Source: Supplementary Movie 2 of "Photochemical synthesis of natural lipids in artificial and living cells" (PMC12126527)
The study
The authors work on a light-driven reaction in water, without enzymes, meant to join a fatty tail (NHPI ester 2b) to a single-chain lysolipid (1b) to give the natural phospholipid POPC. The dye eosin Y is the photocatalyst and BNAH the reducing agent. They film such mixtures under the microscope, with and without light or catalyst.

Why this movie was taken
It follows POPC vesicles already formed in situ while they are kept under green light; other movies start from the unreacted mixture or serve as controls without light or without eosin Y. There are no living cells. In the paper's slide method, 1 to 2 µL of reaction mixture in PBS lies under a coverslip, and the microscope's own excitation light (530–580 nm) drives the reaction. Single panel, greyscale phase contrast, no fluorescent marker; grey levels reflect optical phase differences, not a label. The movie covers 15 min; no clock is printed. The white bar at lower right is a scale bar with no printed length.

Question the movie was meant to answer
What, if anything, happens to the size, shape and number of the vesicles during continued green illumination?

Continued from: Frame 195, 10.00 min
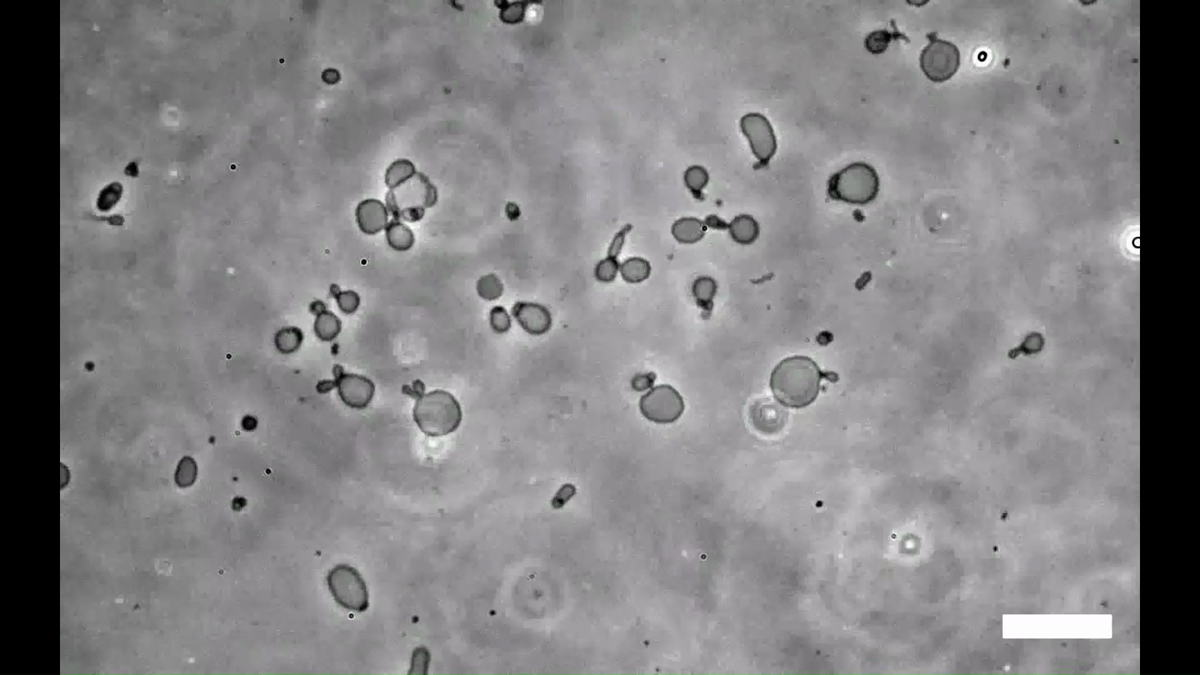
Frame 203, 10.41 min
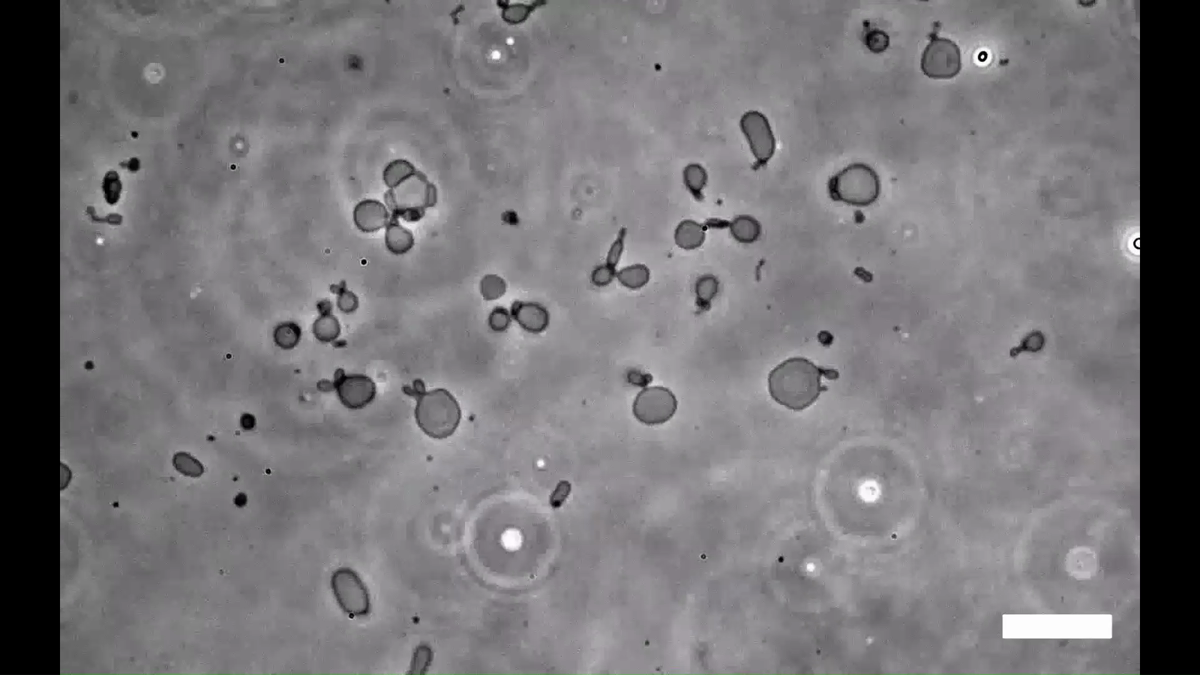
The vesicles stay floppy over these 25 seconds, continuing the fluctuation seen at 10.00 min with no resolvable growth or division. The large budded vesicle left of centre changes from round to egg-shaped, tapering toward its buds by about 10.2 min. The large one to its right becomes slightly angular, and the one near the upper edge briefly points toward its stalk before flattening on the far side. Diameters hardly change, so thermal bending of a low-tension bilayer is enough, and POPC insertion is not needed.

The dark lobe linking the former partners of the freed vesicle now looks longer and thinner, perhaps stretched or turned edge-on, but it still joins them. The freed lobe remains apart. In the tight cluster, the pale central body keeps flat faces against its neighbours, as adhering, deformable membranes would.

Elsewhere, the small tubule at far left swings round and the lower-left elongated vesicle rotates. One budded vesicle near the centre blurs and then sharpens again, which is focal drift rather than loss.

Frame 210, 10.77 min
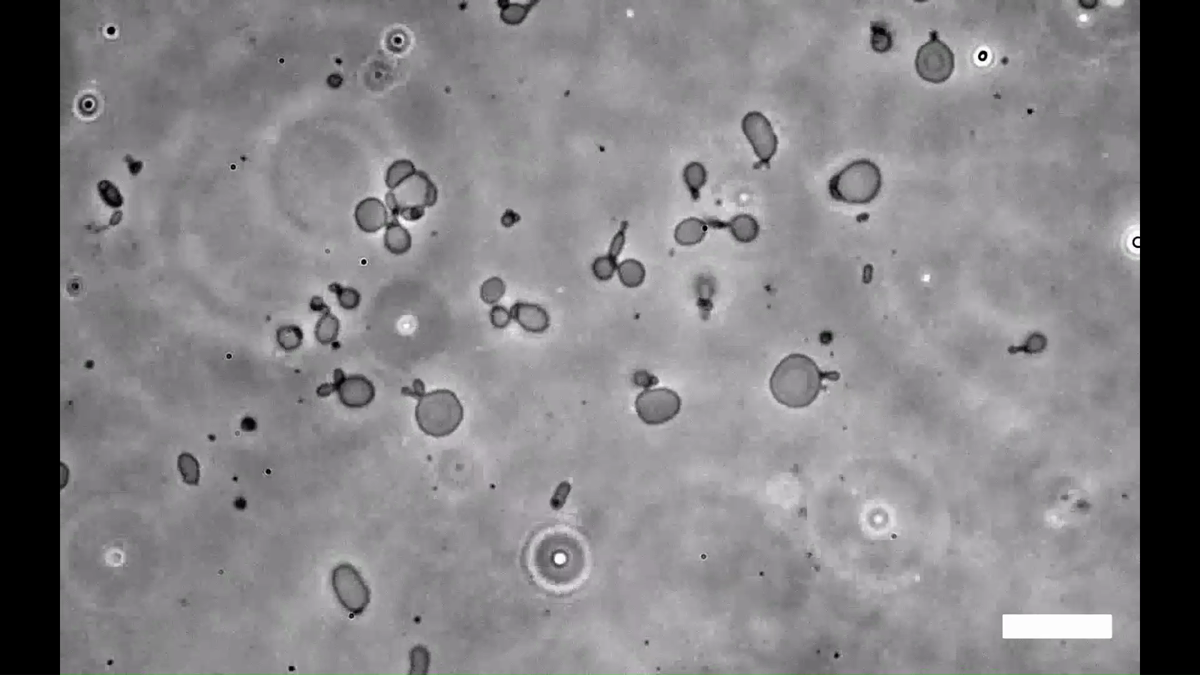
The vesicles keep rearranging spare membrane without resolvable growth or division. The budded vesicle below centre stays nearly round until about 10.7 min, then broadens and flattens beneath its buds. The large one left of centre goes the other way, from egg-shaped to nearly round, and the one near the upper edge rounds up while keeping its stalk. Opposite responses in the same illuminated mixture argue against uniform swelling and fit low-tension bilayers fluctuating at nearly constant area.

In the small group at left, a dark bud sharpens into focus and looks almost separate from its vesicle, but by 10.77 min the vesicle tapers toward it. A thin neck probably still connects them, so this is not fission. The freed lobe stays apart, and its former partners remain bridged.

A droplet crosses the dark-rimmed budded vesicle at about 10.5 min without lasting change, again giving no sign of lipid delivery. Its neighbour near the centre, blurred again, has probably left focus.

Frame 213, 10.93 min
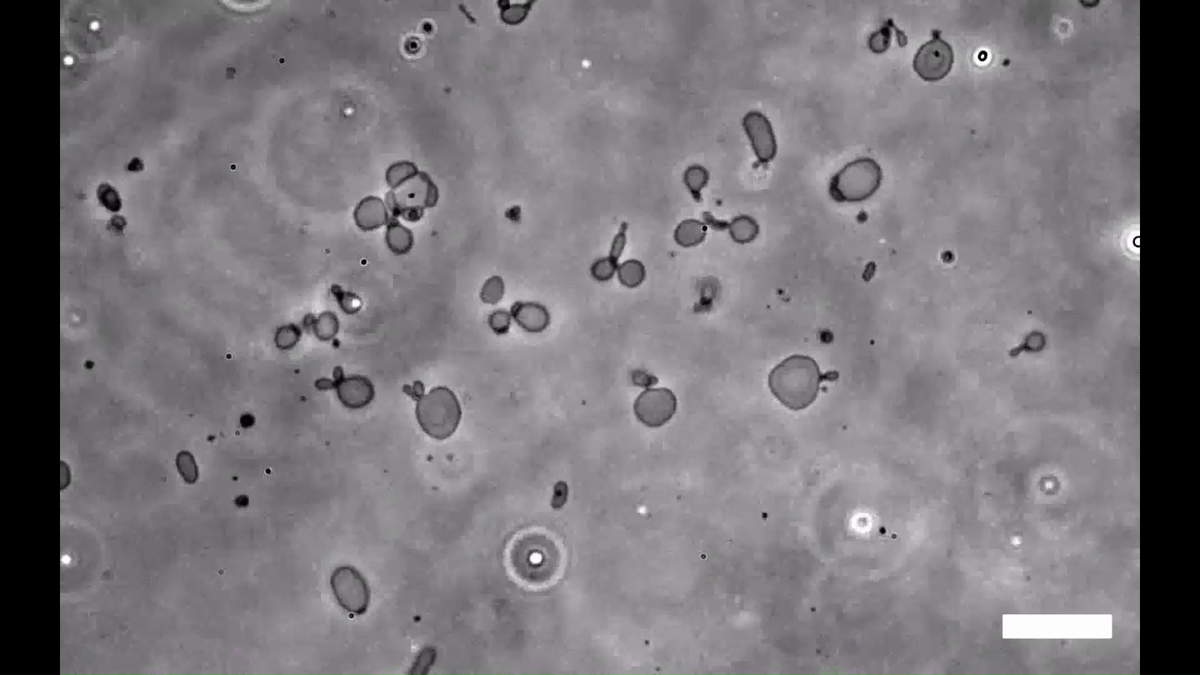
The membranes keep fluctuating without resolvable growth or division over these 10 seconds, and the large vesicles partly reverse their last changes. The budded vesicle below centre goes from broad back to round, while the one left of centre goes from nearly round to a tall oval, both at nearly constant size. Such quick reversals fit low-tension bilayers bending thermally, and need no new POPC.

In the small group at left, the vesicle that tapered toward its bud rounds up by 10.82 min as the bud blurs. The bud then comes back into focus on the vesicle's left side, next to the neighbouring vesicle, and stays there. It probably swung round on the thin neck I proposed at 10.77 min, which makes fission less likely, though the bud may now also touch the neighbour.

The branched filament beside the small upper-right vesicle is visible again, as repeated turning predicts. The freed lobe stays apart and its former partners remain bridged.

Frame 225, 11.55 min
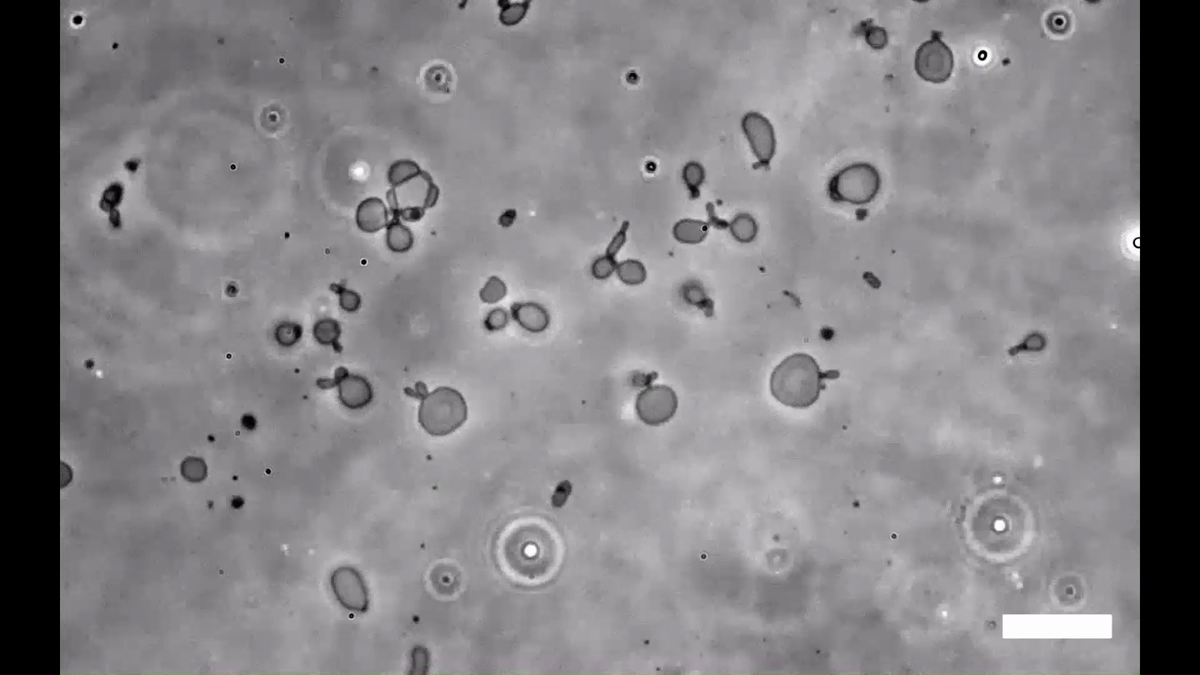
The membranes keep reshaping at nearly constant size over this short span, again without resolvable growth or division. The large budded vesicle left of centre relaxes from a tall oval to nearly round by about 11.2 min, while the small oval vesicle near the centre becomes three-sided. Such opposite changes under the same light fit floppy bilayers better than uniform swelling. The lower-left elongated vesicle ends round, probably end-on again.

In the small group at left, the mobile bud no longer lies on its vesicle's left side after about 11.1 min and is not seen by 11.55 min. It probably swung out of focus on its thin neck. The dark cap on the neighbour was already there earlier, and so was the small dark body below the vesicle's other side, so neither is evidence that the bud was transferred or released.

The large right-hand vesicle briefly shows its bud as two lobes, then one, which fits turning rather than new budding. A thin filament nearby bends and rotates freely. The separated small vesicle stays apart, and the link between its former partners tilts but persists.

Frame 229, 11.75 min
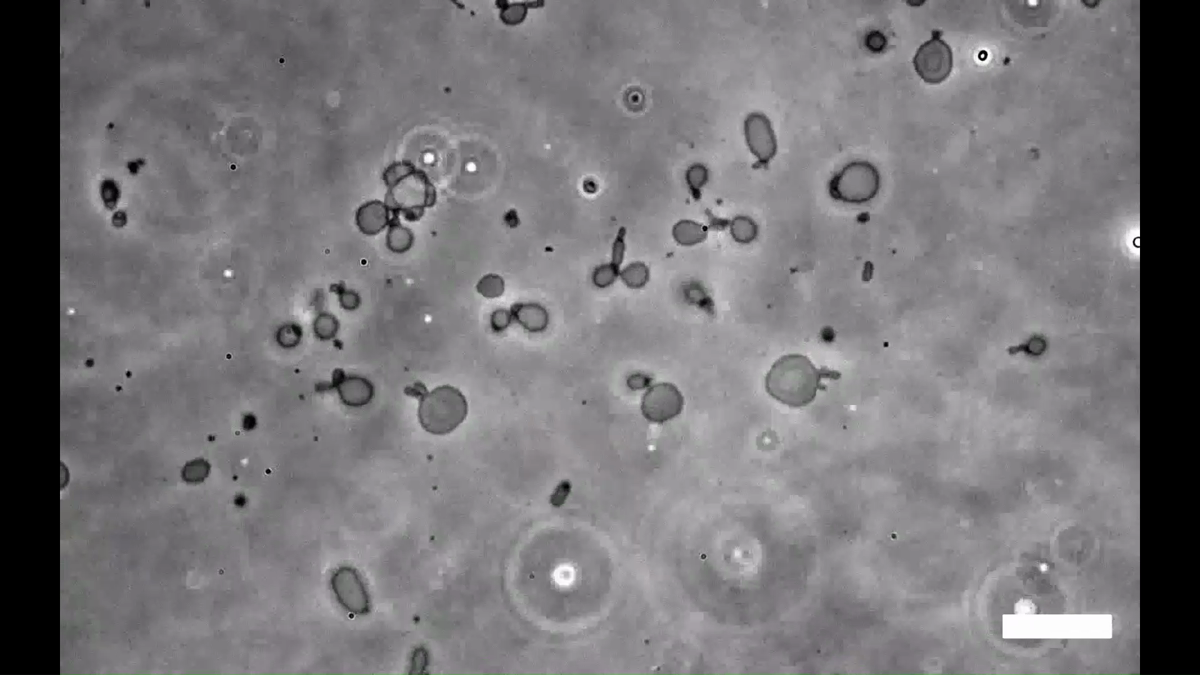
The membranes keep fluctuating without resolvable growth or division over these 12 seconds. The budded vesicle below centre flattens into a broad oval by about 11.7 min and is nearly round again by 11.75 min, while the large one to its right becomes bluntly three-sided and then rounder, both at nearly constant size. Low-tension bilayers would do this thermally, without new POPC.

The lower vesicle's blurred bud sharpens into a small oval lobe with its own lumen, joined through a dark neck. It most likely turned or came into focus, so this does not show a new daughter forming. The small vesicle at lower left elongates again, supporting an end-on view at 11.55 min.

In the small group at left, a blurred body begins to reappear above its vesicle, where the mobile bud sat before. It is probably the same bud swinging back on its neck, still out of focus. The dark body below the vesicle and the cap on the neighbour are unchanged. The filament beside the small upper-right vesicle is again hidden. The separated small vesicle stays apart and its former partners remain bridged.

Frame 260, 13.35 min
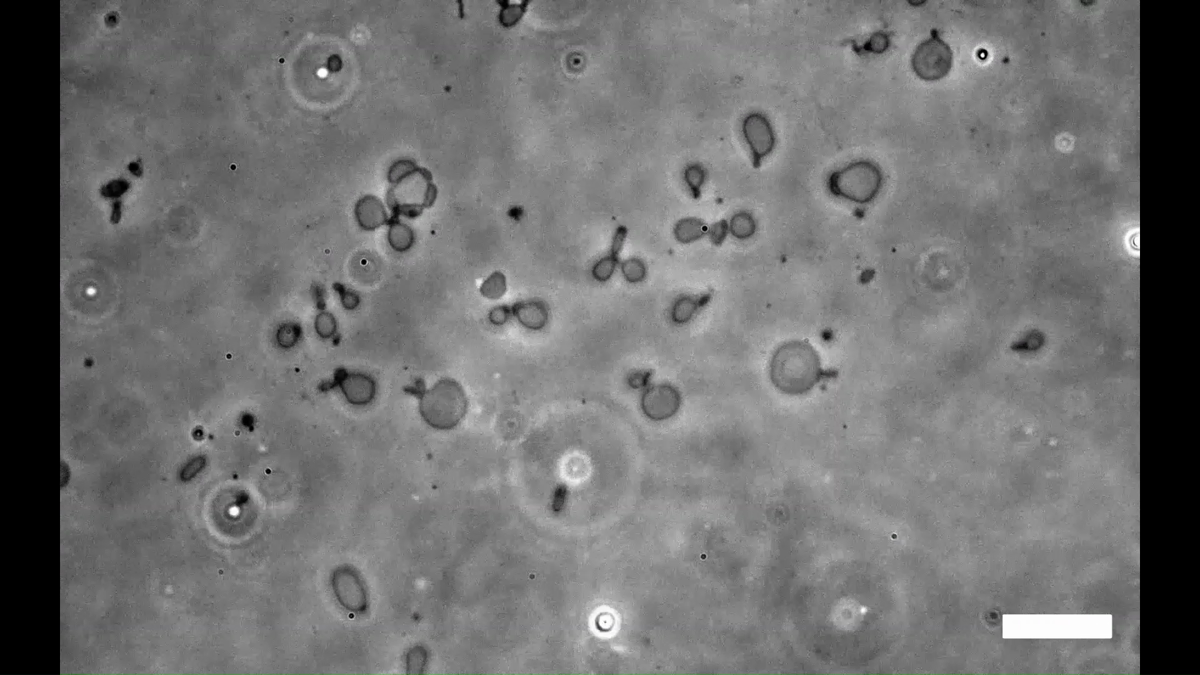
The vesicles mostly rearrange existing membrane over these 1.6 minutes. The large budded ones keep their diameters to within about 1 to 2%, and outlines soften with focus, so any POPC insertion is near or below what these images resolve. Spare area still shows in shape changes: the elongated upper vesicle ends as a pear tapering into its tail, the dark-rimmed one becomes bluntly three-sided, and so does the small unbudded oval near the centre.

The vesicle blurred near the centre comes back into focus at about 13.1 min as an oval body, just as its tail swings round, confirming that it had only left focus. The small upper-right vesicle shows its filament again.

In the left group, the mobile bud comes and goes above its vesicle, blurred at about 11.9 min and lying close above it again by 13.35 min. Returning to the same place favours a tether over free detachment. The link between the former partners looks shorter and broader by 13.35 min, probably having turned; the separated small vesicle stays apart.

A droplet lies over the lower rod without enlarging it, so lipid uptake is not apparent.

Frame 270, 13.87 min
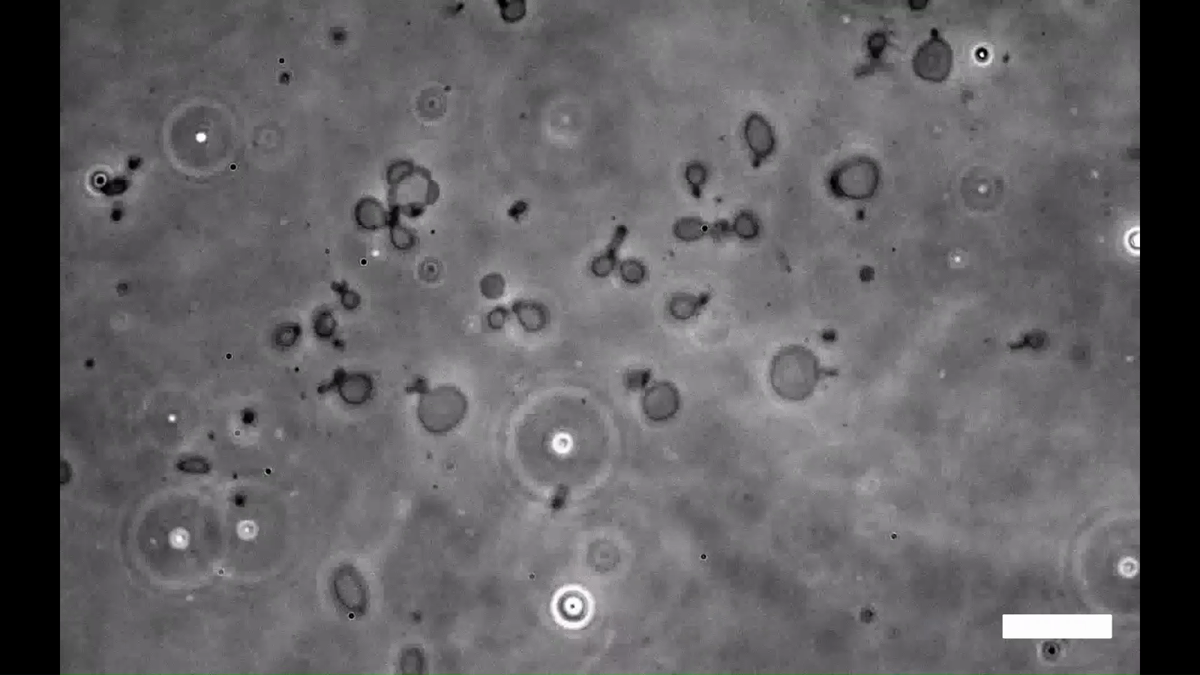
The membranes keep fluctuating over these 30 seconds without resolvable growth or division. The small unbudded vesicle near the centre loses its three-sided shape within a few seconds and then stays round. The stalked vesicle near the upper edge goes the other way, drawing out toward its stalk, and the lowest lobe of the tight cluster tapers toward its neighbours. Large bodies keep their diameters, so low-tension bilayers bending at nearly constant area still explain this without new POPC.

The droplet near the lower rod shifts aside and leaves the rod no larger, further evidence against visible lipid uptake. The lower-left elongated vesicle passes through round and elongated views, as tumbling predicts.

The lumen in the lobe of the vesicle below centre is no longer distinct, probably through turning or focus. The link between the former partners is fainter but still present, and the freed lobe stays apart. In the left group, the small body above the vesicle has disappeared; folding or focus could explain this, so detachment is unproven.

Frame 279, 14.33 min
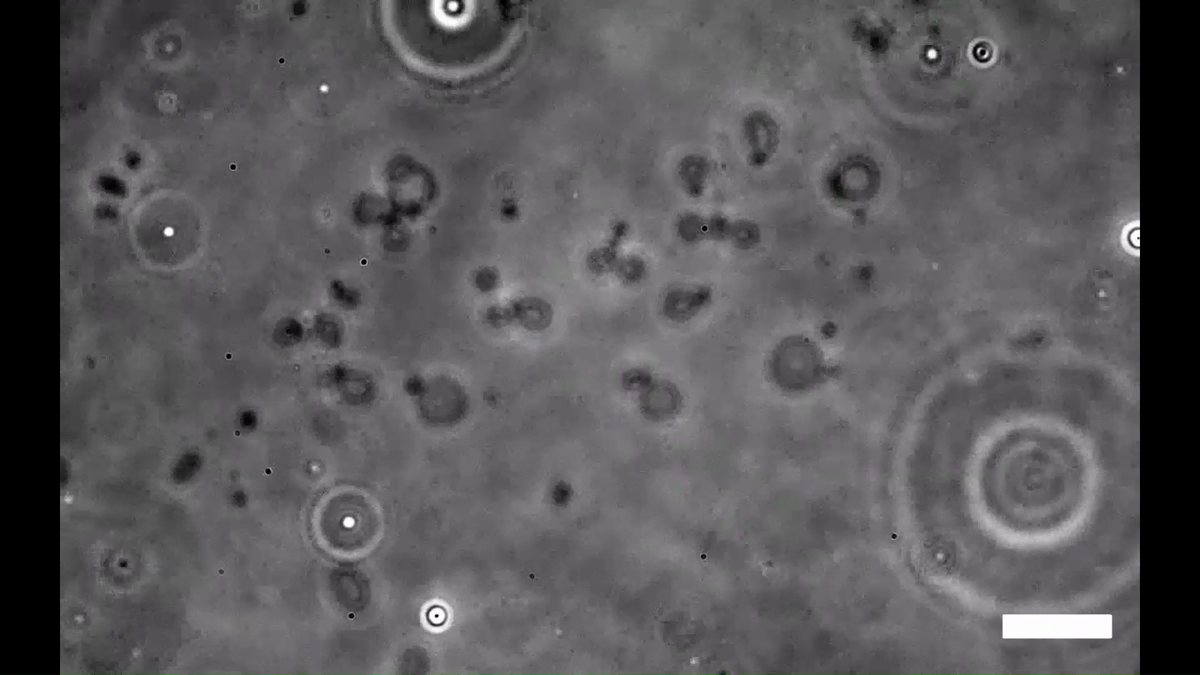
The vesicles keep fluctuating at nearly constant size until about 14.23 min, without resolvable growth or division over this short, softly focused span. The link between the former partners of the separated small vesicle is distinct again by 14.12 min, so its fading at 13.87 min was not a break. The small vesicle drifts closer to them but does not visibly rejoin.

At 14.33 min almost every vesicle blurs at once while holding its place, which is a focus shift rather than membrane thickening, dissolving or lumen loss.

The stalked vesicle near the upper edge is hardest to recognise because a bright, ringed droplet now lies over it. It keeps its size and stalk at 14.28 min, three seconds earlier, and a faint dark outline still surrounds the droplet, so masking by the droplet and defocus is the likeliest reading. Nothing here shows detachment, bursting or merger with the droplet.

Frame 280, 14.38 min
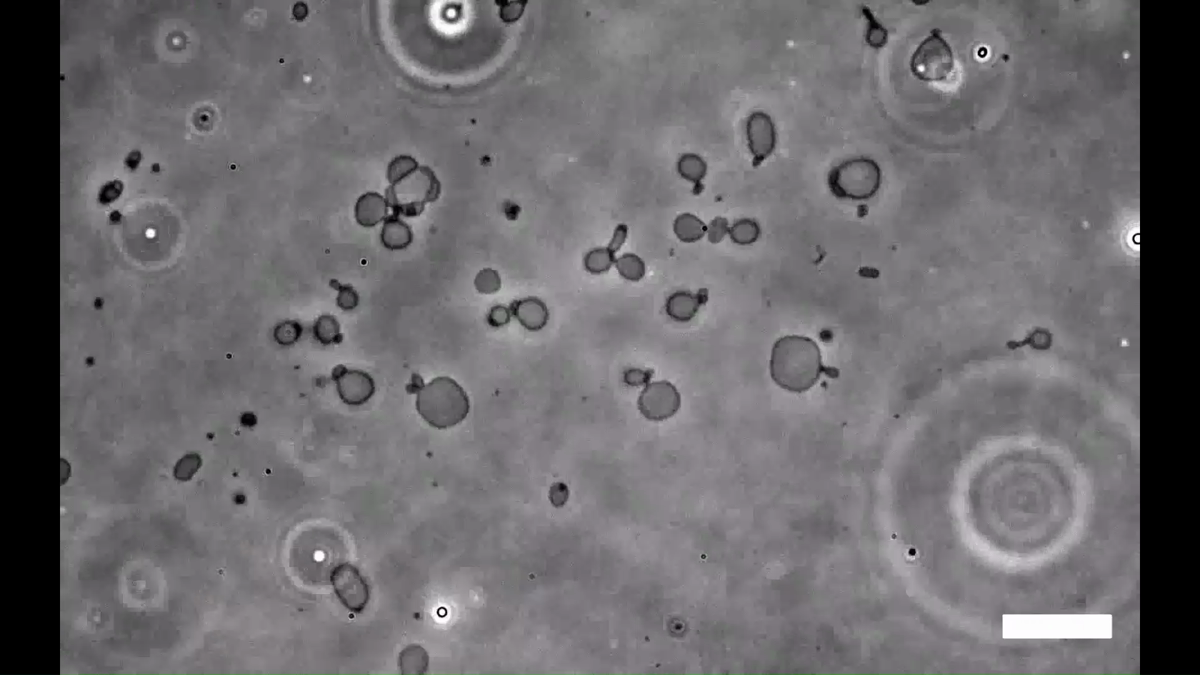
The vesicles prove intact once focus returns within about three seconds, so the blur at 14.33 min involved no dissolving, bursting or loss of contents. The large budded bodies reappear in the same places at nearly the same diameters, with dark rims and grey lumens, and no growth or division is resolved in this step.

The stalked vesicle near the upper edge is also clear again, tapering toward its stalk, with a bright droplet overlapping its lower side. They overlap without visible merging or vesicle enlargement.

The former partners remain bridged, and the link now looks like a small lobed body with its own paler interior, so it is probably a small vesicle or beaded tubule. The separated small vesicle stays apart with its bud. The large right-hand vesicle is slightly squared, as a slack bilayer could be, and a small vesicle near the right edge clearly carries a thin stalk ending in a knob, consistent with stored membrane area.

